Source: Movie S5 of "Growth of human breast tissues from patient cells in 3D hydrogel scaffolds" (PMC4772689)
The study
The authors take clusters of primary epithelial cells from patients' breast reduction tissue and seed them, without stromal cells, into a 3D hydrogel made of collagen I, laminin, fibronectin and hyaluronan, with insulin, EGF and hydrocortisone. They study how the resulting organoids, which have ducts and lobules, take shape.

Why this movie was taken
It is part of the live description of organoid morphogenesis. One organoid is filmed in the hydrogel by transmitted light, in a single greyscale panel with no fluorescent marker. It had been grown for 8 days when filming began. Images were taken every 10 min for 24 h (145 frames, played at 8 frames per second), on a heated stage with 5 % CO2. Stills of one outgrowth, which the paper calls a terminal ductal lobular unit, appear in Fig. 4d. No additional hormone or drug treatment is stated for this movie. No clock or scale bar is visible in the first and last frames, and the movie's scale is not stated.

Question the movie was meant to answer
How do the outgrowths of the organoid, and the cells in them, behave over a day in the hydrogel?

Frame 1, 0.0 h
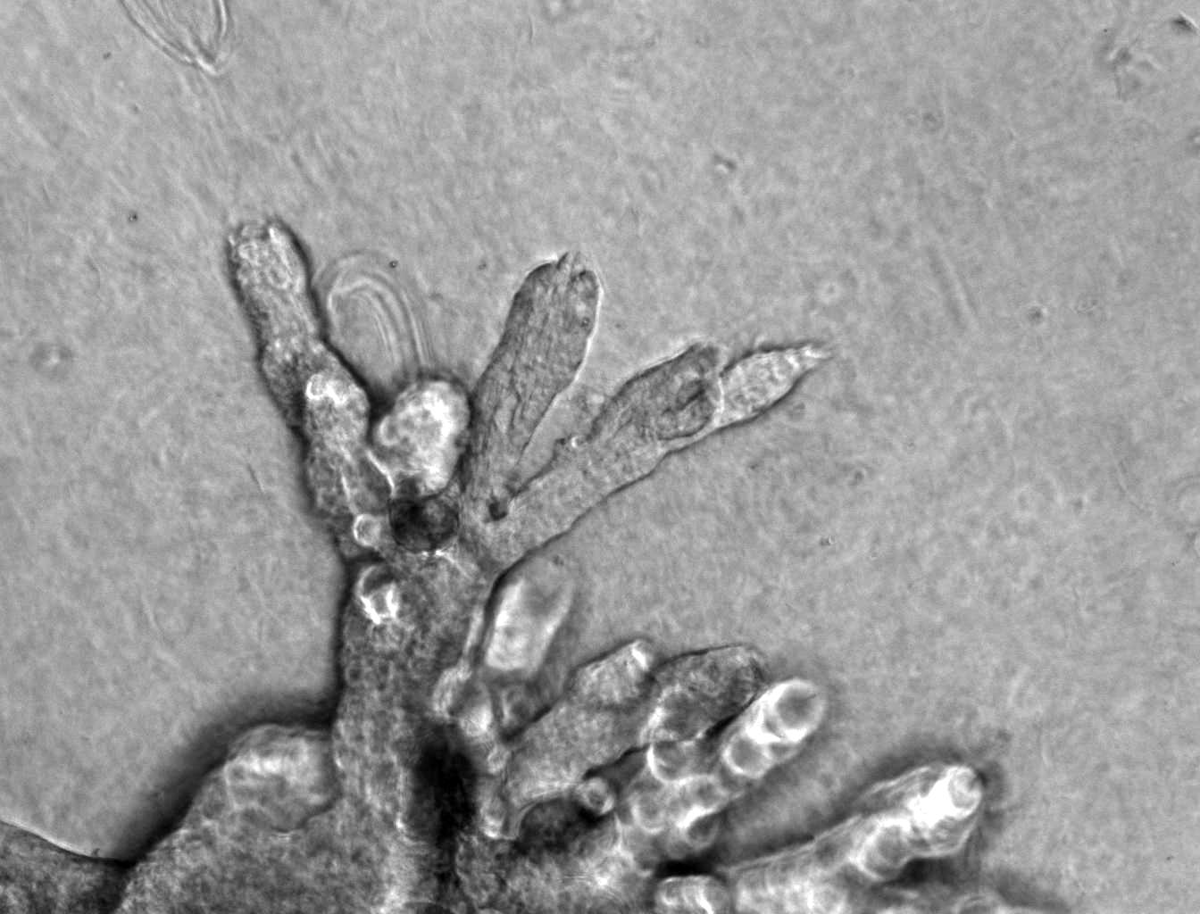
After 8 days in the gel, this patient-derived breast epithelium has already built a branched tree: a thick, multicellular trunk rises from the organoid body and splits into several finger-like branches, and shorter buds crowd the neighbouring flank. The trunk and its branches resemble a duct ending in a lobular unit, and the paper calls one such outgrowth a terminal ductal lobular unit. In breast tissue, an inner luminal layer lines the duct and contractile basal (myoepithelial) cells wrap it against the basement membrane. Without markers, I cannot assign those identities here.

No stromal cells were seeded, so branching must come from the epithelium, the supplied hormones and growth factor (insulin, EGF, hydrocortisone) and the matrix. Collagen I offers fibres to pull on, while laminin and fibronectin offer integrin ligands. EGF probably supports proliferation and motility.

The branches differ in form: some end bluntly, while one narrows to a pointed tip, perhaps a leading cell or cells probing the collagen. Smooth flanks suggest the cells remain cohesive rather than scattering. The dark round body at the branch point could be dense or dying cells, or an out-of-plane bud. The coming day will test whether branches extend, retract or rearrange, and how cells move within them.

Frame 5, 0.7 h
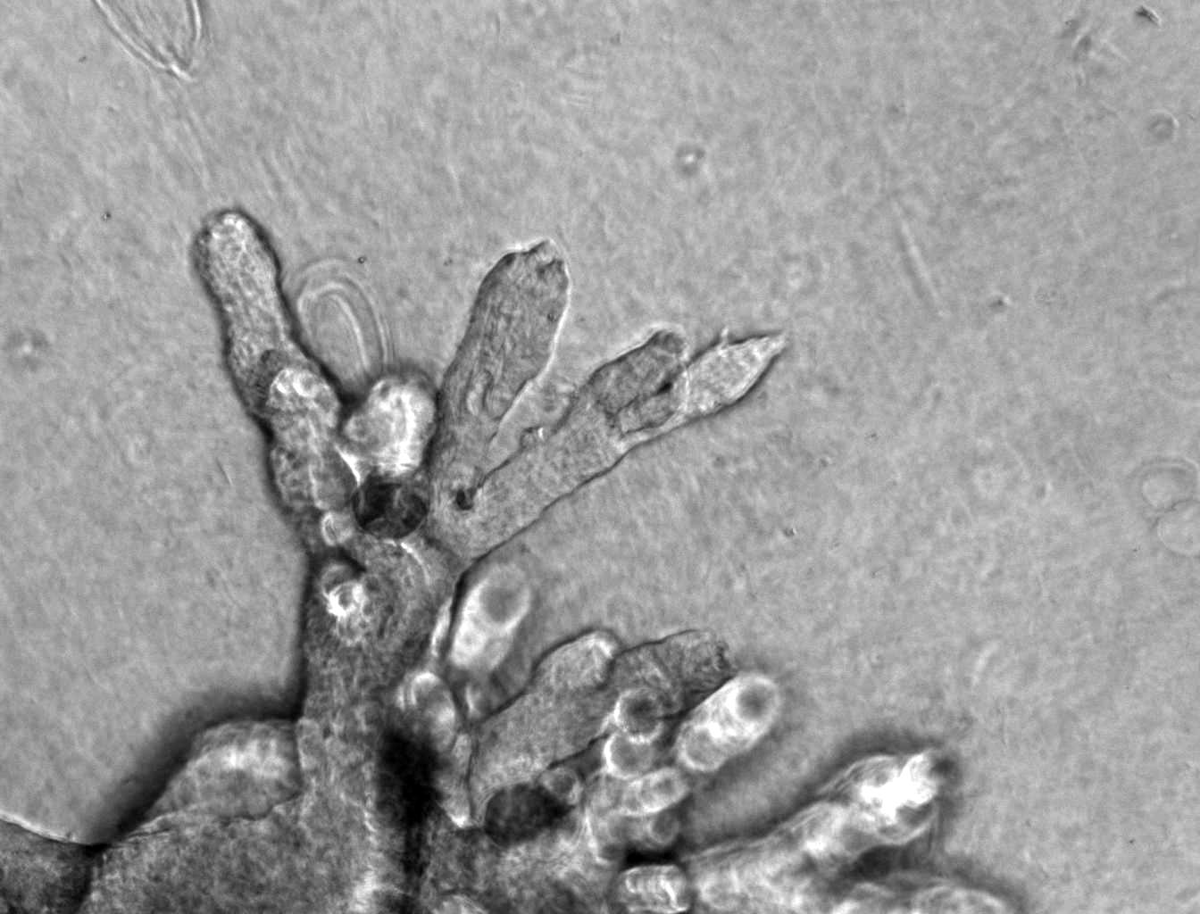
The epithelium is moving cells inside an almost fixed architecture. Over 40 min no branch clearly extends or retracts, yet in the stalk of the middle branch the texture and a curved internal fold slide toward the tip, while the branch outline and the gel beside it do not move with them. Cells there are probably migrating together along the branch axis; they travel about a twentieth of the branch's length in half an hour, faster than the tip can advance. In other human breast organoids in collagen, cells stream back and forth along branches in the same way (PMC10903482). The whole organoid and nearby specks in the gel also shift together, and that shared displacement is not migration or growth.

At the end of the leftmost branch, cells smooth a notched, uneven tip into a rounded cap, probably by pulling on shared junctions through cortical actomyosin tension. The pointed branch keeps its taper, but a short spike now stands along its edge near the tip, perhaps a protrusion probing collagen.

Arc-like texture also appears in the trunk just below the branch point. It might reflect cells moving around the duct's axis, but I cannot follow any cell there.

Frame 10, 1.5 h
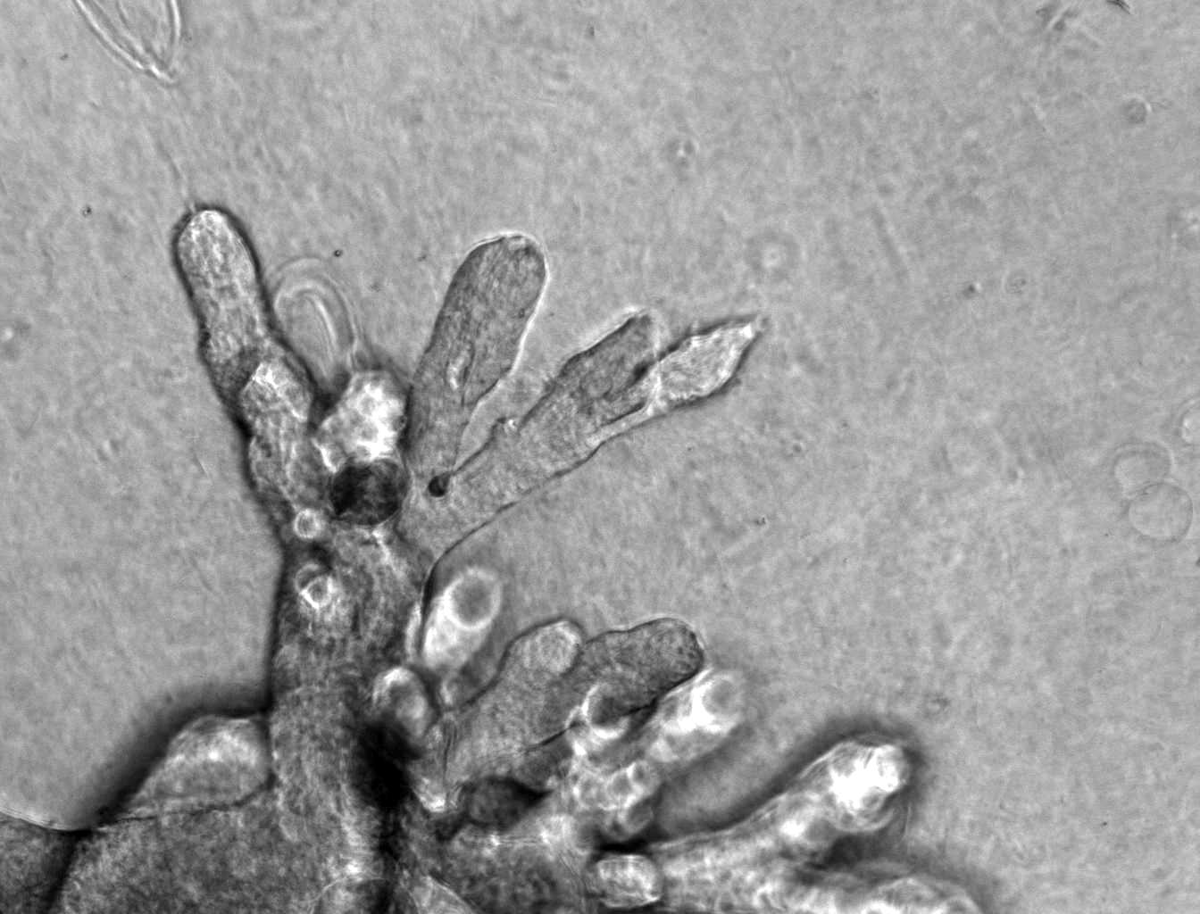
The branches are rounding off at their ends without growing longer, while cells keep streaming toward the tip of the middle branch. Its internal fold has moved a further step tipward and narrows to a slit, and the stalk texture follows it, more slowly now. With the tip not advancing, arriving cells should pack into the end, and its angular, notched margin has become a smooth dome. Junctional tension probably helps, since the leftmost tip and the larger outgrowth on the lower flank round up over the same period.

Between the leftmost branch and the mound above the dark body, a pale, arch-ended outgrowth lying out of the focal plane has become shorter. It is probably a bud withdrawing into the tissue or tilting away, because the gel specks beside it do not follow its end.

The pointed branch keeps a narrow tip but bulges behind it into a spindle. The short spike along its edge is no longer distinct, so if it was a protrusion it was short-lived. Arcs persist in the trunk, but I cannot follow any cell around them, so rotation there is unproven.

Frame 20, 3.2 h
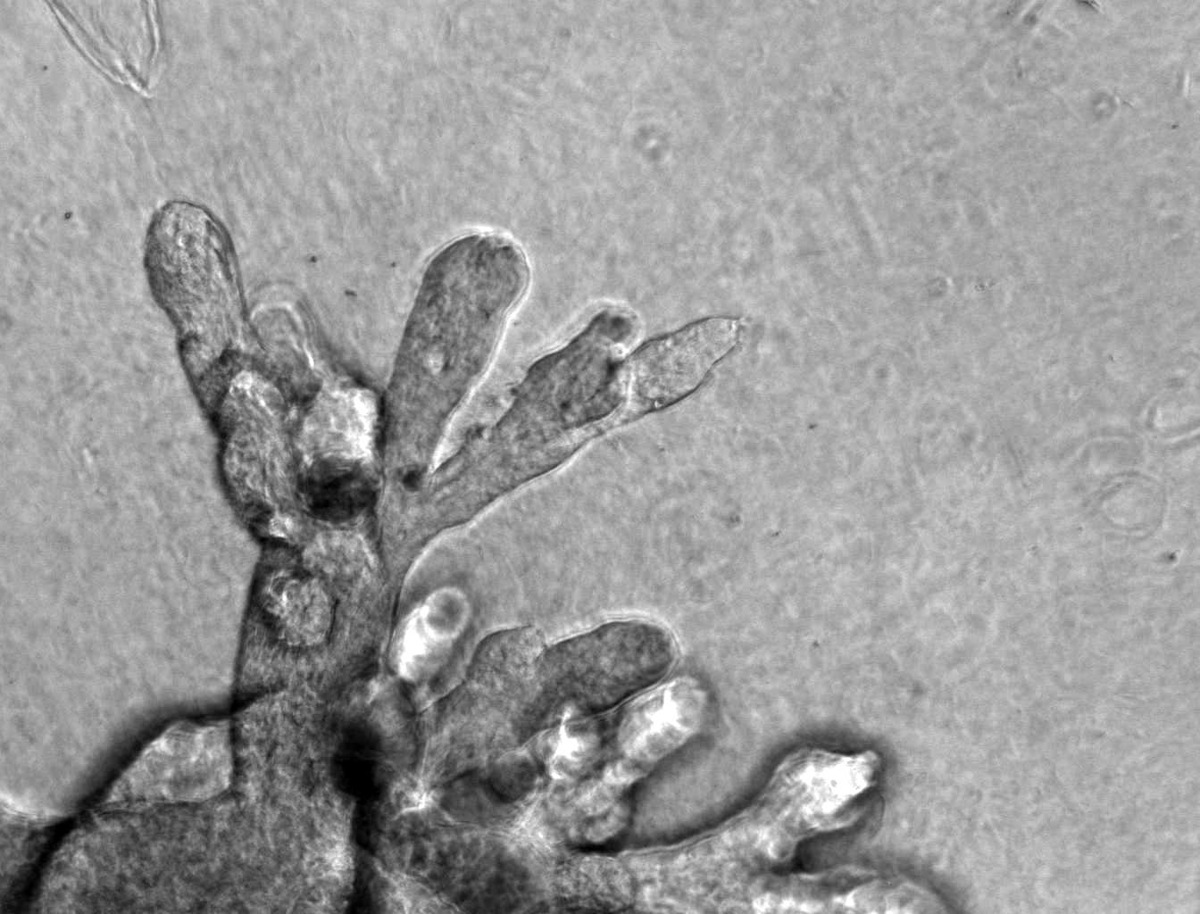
The epithelium rearranges along its trunk and withdraws one small outgrowth, while the main branches keep their length. Tipward streaming in the middle branch's stalk fades out by about 2.2 h, and the branch becomes a smooth club, wider toward its end, its internal fold reduced to a spot. Cells that migrated in have probably packed into the end; in other human breast organoids tips thicken just before the stream reverses (PMC10903482), though I see no clear reversal here. Cell growth could contribute; I see no clear divisions.

The pale arched outgrowth beside the leftmost branch keeps shortening, and its end now lies about three quarters as far beyond the mound as at the start. In the trunk, a small ring broadens into a textured round patch, probably a bud seen end-on. The distance from it to the branch point grows by about a quarter, and the branch point moves outward against nearby gel specks, so the upper trunk is probably lengthening and carrying the branches with it.

Rounding is not universal: the pointed branch's forked neighbour ends in a small knob set off by a notch, and the far lower branch changes from a rounded tip to an angular one. Tip shape looks reversible. Focus is drifting slightly, so part of the patch's broadening may be optical.

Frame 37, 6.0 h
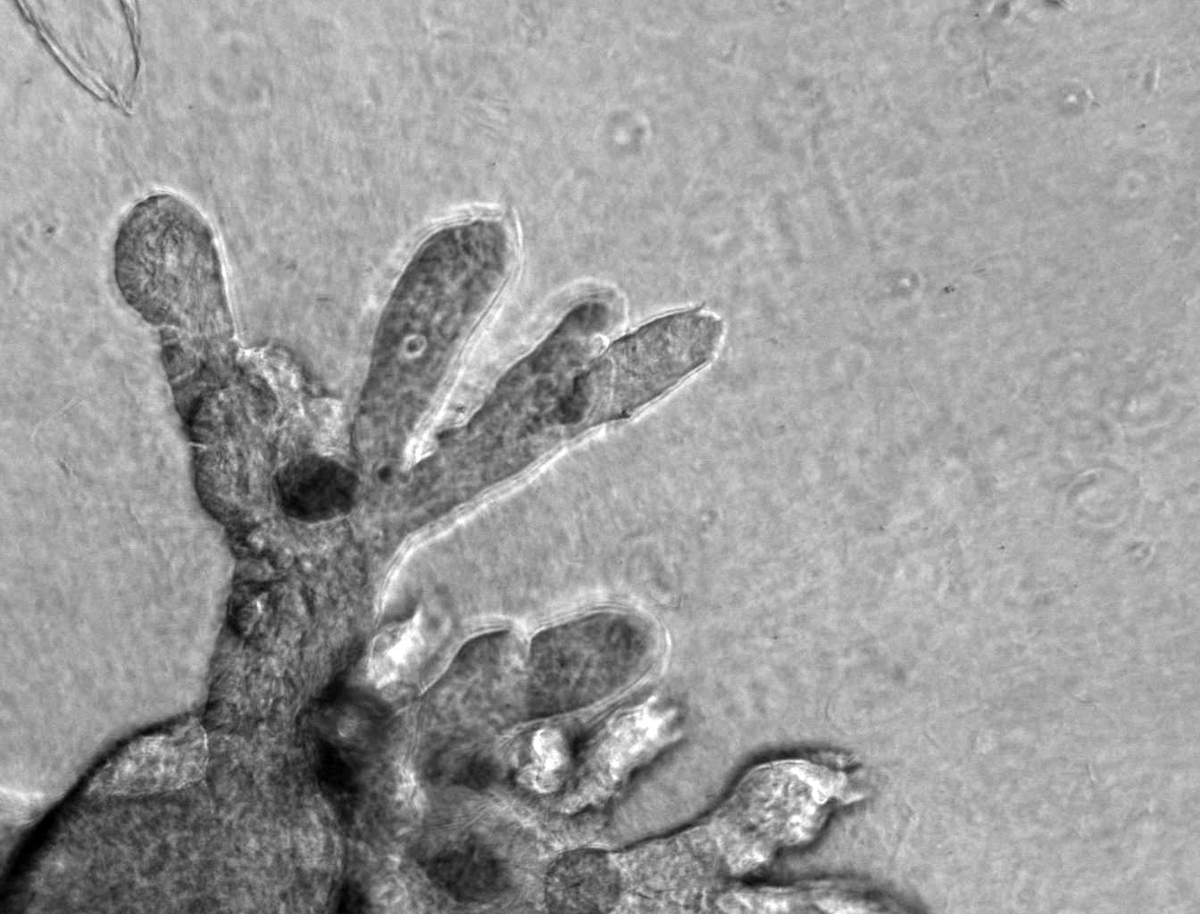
The tree now grows outward: the middle branch lengthens by about a tenth from the branch point, and the branch point itself moves farther into the gel relative to nearby specks, as expected if the trunk is elongating too. Cells that packed into the middle branch's end may be turning thickness into advance; its dome gains a small peak by 4.5 h and then a sharp corner. Growth may contribute, but no division is evident.

The leftmost finger swells into a bulb behind which a neck appears, and the once-pointed branch widens into a blunt club, so its taper was temporary. Two lower ends turn ragged with short prongs, probably cell protrusions, so pushing and rounding coexist.

The pale arched outgrowth beside the leftmost branch continues to shorten and by about 5.2 h has merged into the slope of the mound. Its cells probably withdrew into the tissue, though tilting out of the plane is possible.

A ring now sharp in the middle branch, perhaps a vacuole or tiny lumen, keeps its place. Beyond the leftmost branch a separate tapered structure, probably another outgrowth, advances, and the gap to the leftmost tip is down to about half of its starting width; both ends move into it. The trunk's round patch fades, but refocusing could explain that.

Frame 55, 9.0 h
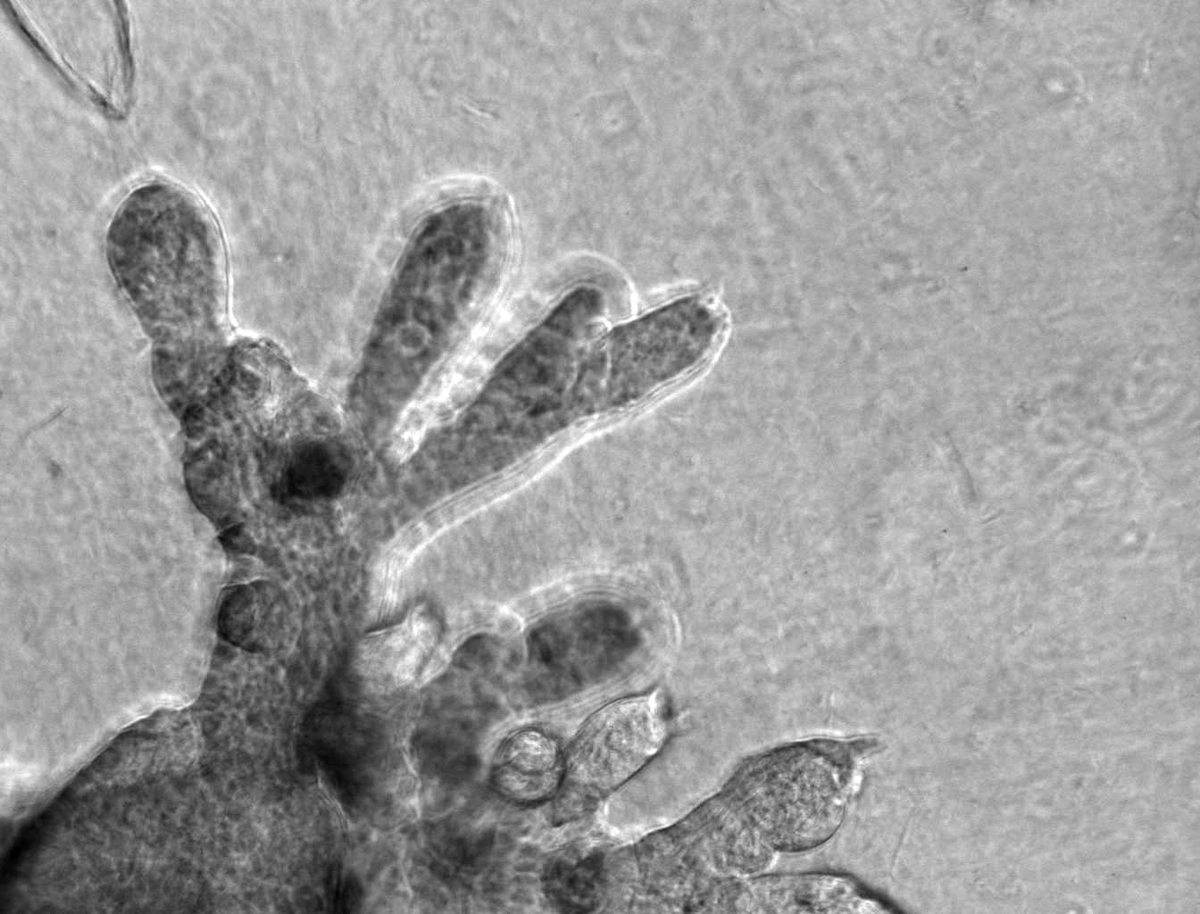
Cells inside the leftmost bulb are now changing places faster than cells elsewhere. Within 40 min most of its fine internal pattern is replaced, while the pattern in the trunk and in the outer fork arm is better retained over the same frames. The bulb's outline hardly changes, so cells are probably moving past one another within a cohesive end; focus drift may exaggerate this. Persistent rotation of such rounded ends has been seen in other human breast organoids (PMC10903482), but no direction can be read here.

The far lower branch pushes outward: its ragged tip resolves into a single point by about 7.5 h, then reaches slightly farther into the gel while the body behind fills into a smoother club. Probably a few leading cells grip collagen through integrins while followers stay attached. The once-pointed branch also regains a small sharp corner, so its blunting was not final.

On the trunk's flank, the round patch reads as a distinct knob at the edge, consistent with a persistent bud whose sharpness varies with depth. Cells above the dark body smooth a ragged shoulder into a mound. A faint round profile beside it appears around 7.5 h and is gone by 9 h, perhaps a transient bleb or loose cell.

The middle branch's ring persists in place.

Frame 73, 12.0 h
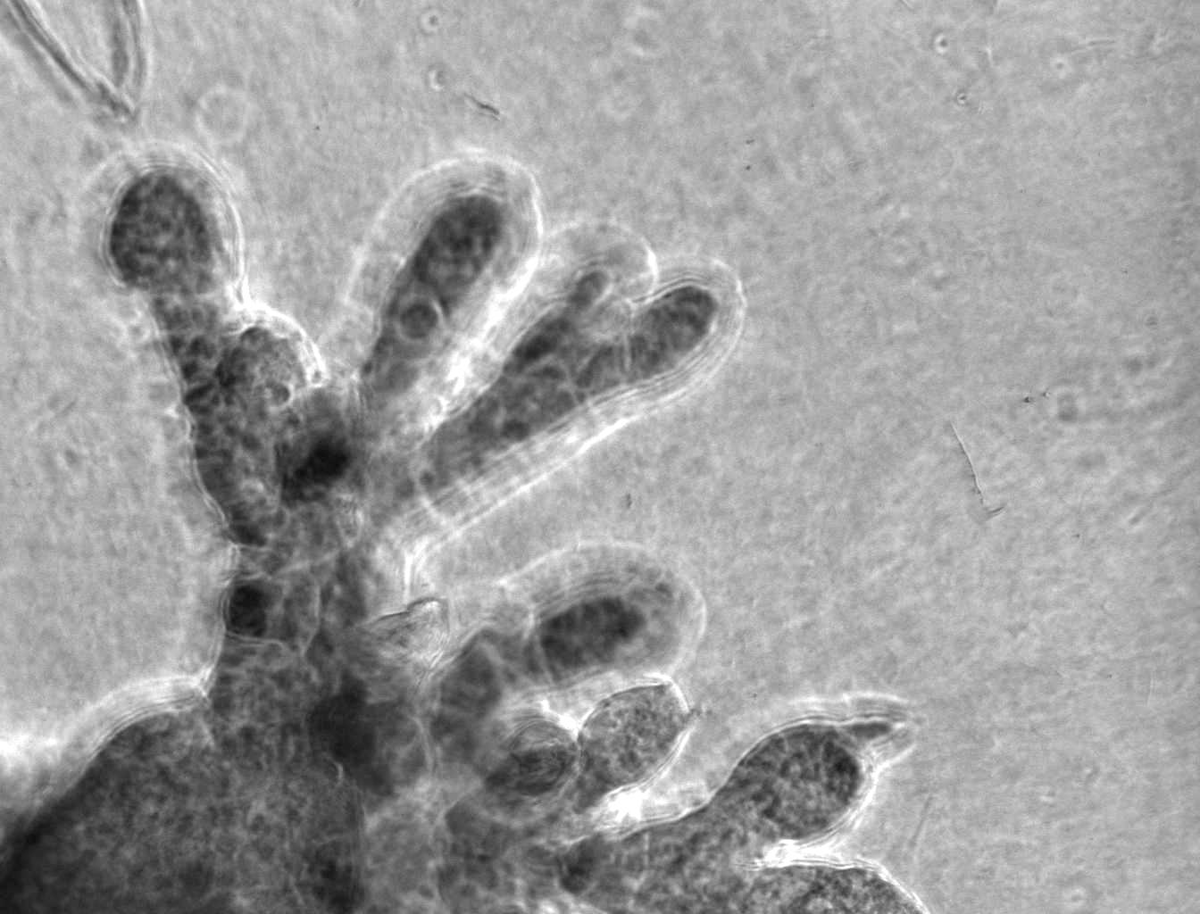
The epithelium keeps its main branches while the far lower branch continues to lead. Its tip moves a little farther from the branch point, and the thin spike thickens into a beak continuous with the rounded body, probably as followers move in behind leaders. The once-pointed branch loses its corner by about 10 h, perhaps because a brief probe withdrew. Its forked neighbour keeps a small knob across a distinct cleft, and the small lower outgrowth plumps up from an angular cup, consistent with junctional tension and cell redistribution.

The fine internal pattern of the leftmost bulb is still replaced faster than that of the trunk or the fork, so its cells probably remain mobile behind a steady outline.

Sharpness falls steadily through these hours and halos widen around every branch at once, so the focal plane is leaving the tissue's midplane. That is enough to explain why the trunk's flank knob becomes a small dark core with curved outlines beside it, and why the dark body at the branch point looks smaller and irregular from about 11 h. Neither merging of the knob into the duct nor shrinkage of the dark body is established. The middle branch's ring persists near its place, wider and softer as expected out of focus.

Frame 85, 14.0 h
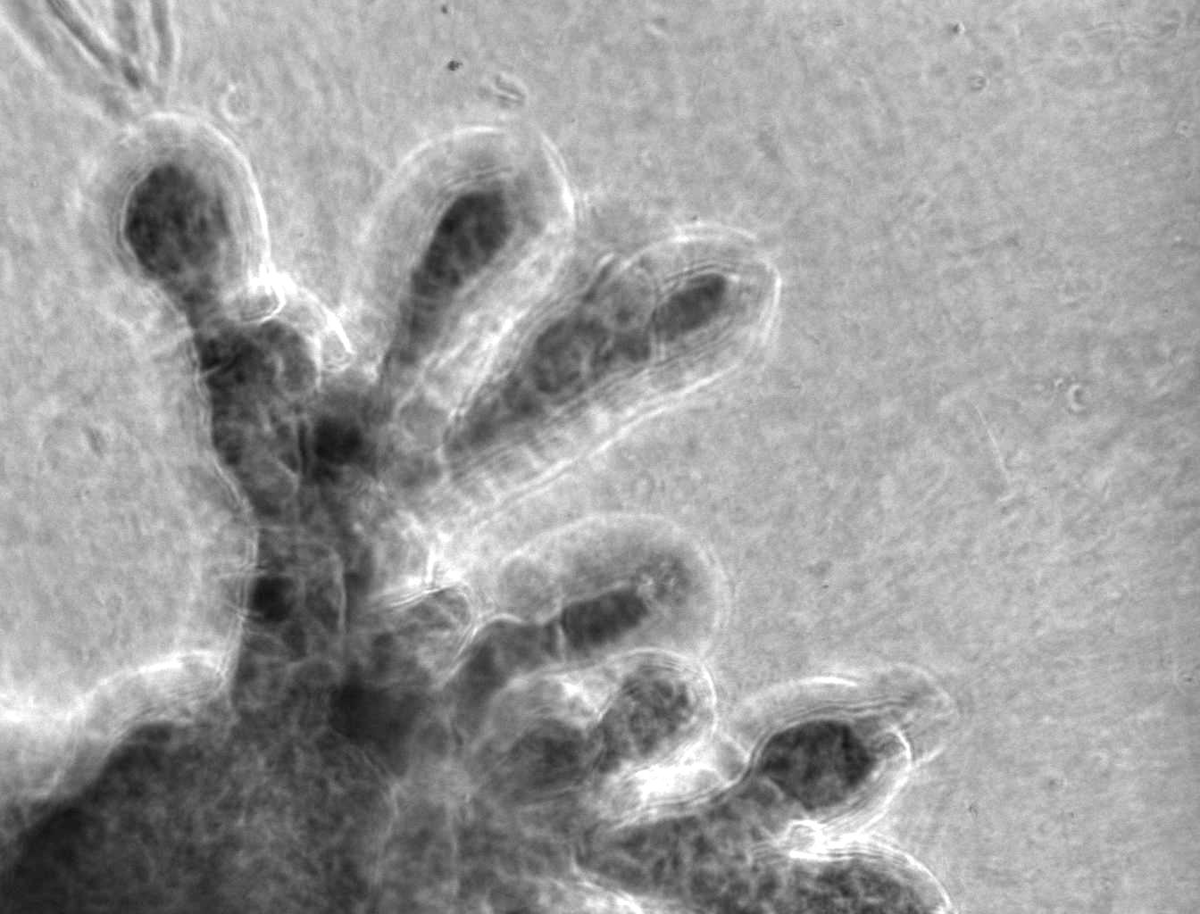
The epithelium shows no shape change here that can be separated from loss of focus. Halos widen around every branch together and fine detail fades continuously, so the forked neighbour's knob and the cleft beside it, which become indistinct from about 13 h, may simply lie outside the focal plane. Rounded outlines that take their place are consistent with packed cells seen at another depth, and do not show that two arms fused.

The small lower outgrowth loses its corner by about 12.7 h and looks like a dome. Junctional tension could round it, but blur would also hide a small point. At the far lower branch, the dense beak fades to a pale outline that still reaches ahead of the rounded body, so its leaders probably keep their place.

On the trunk's flank, a short pointed projection appears beside the dark core around 13 h and is less distinct by 14 h, perhaps a brief protrusion or a focus effect. Lengthwise outlines in the duct suggest axially elongated cells, but their identity is unknown. The middle branch's ring is hidden, and its loss is not established.

No branch is lost and no cells scatter, so the tissue remains cohesive through this interval.

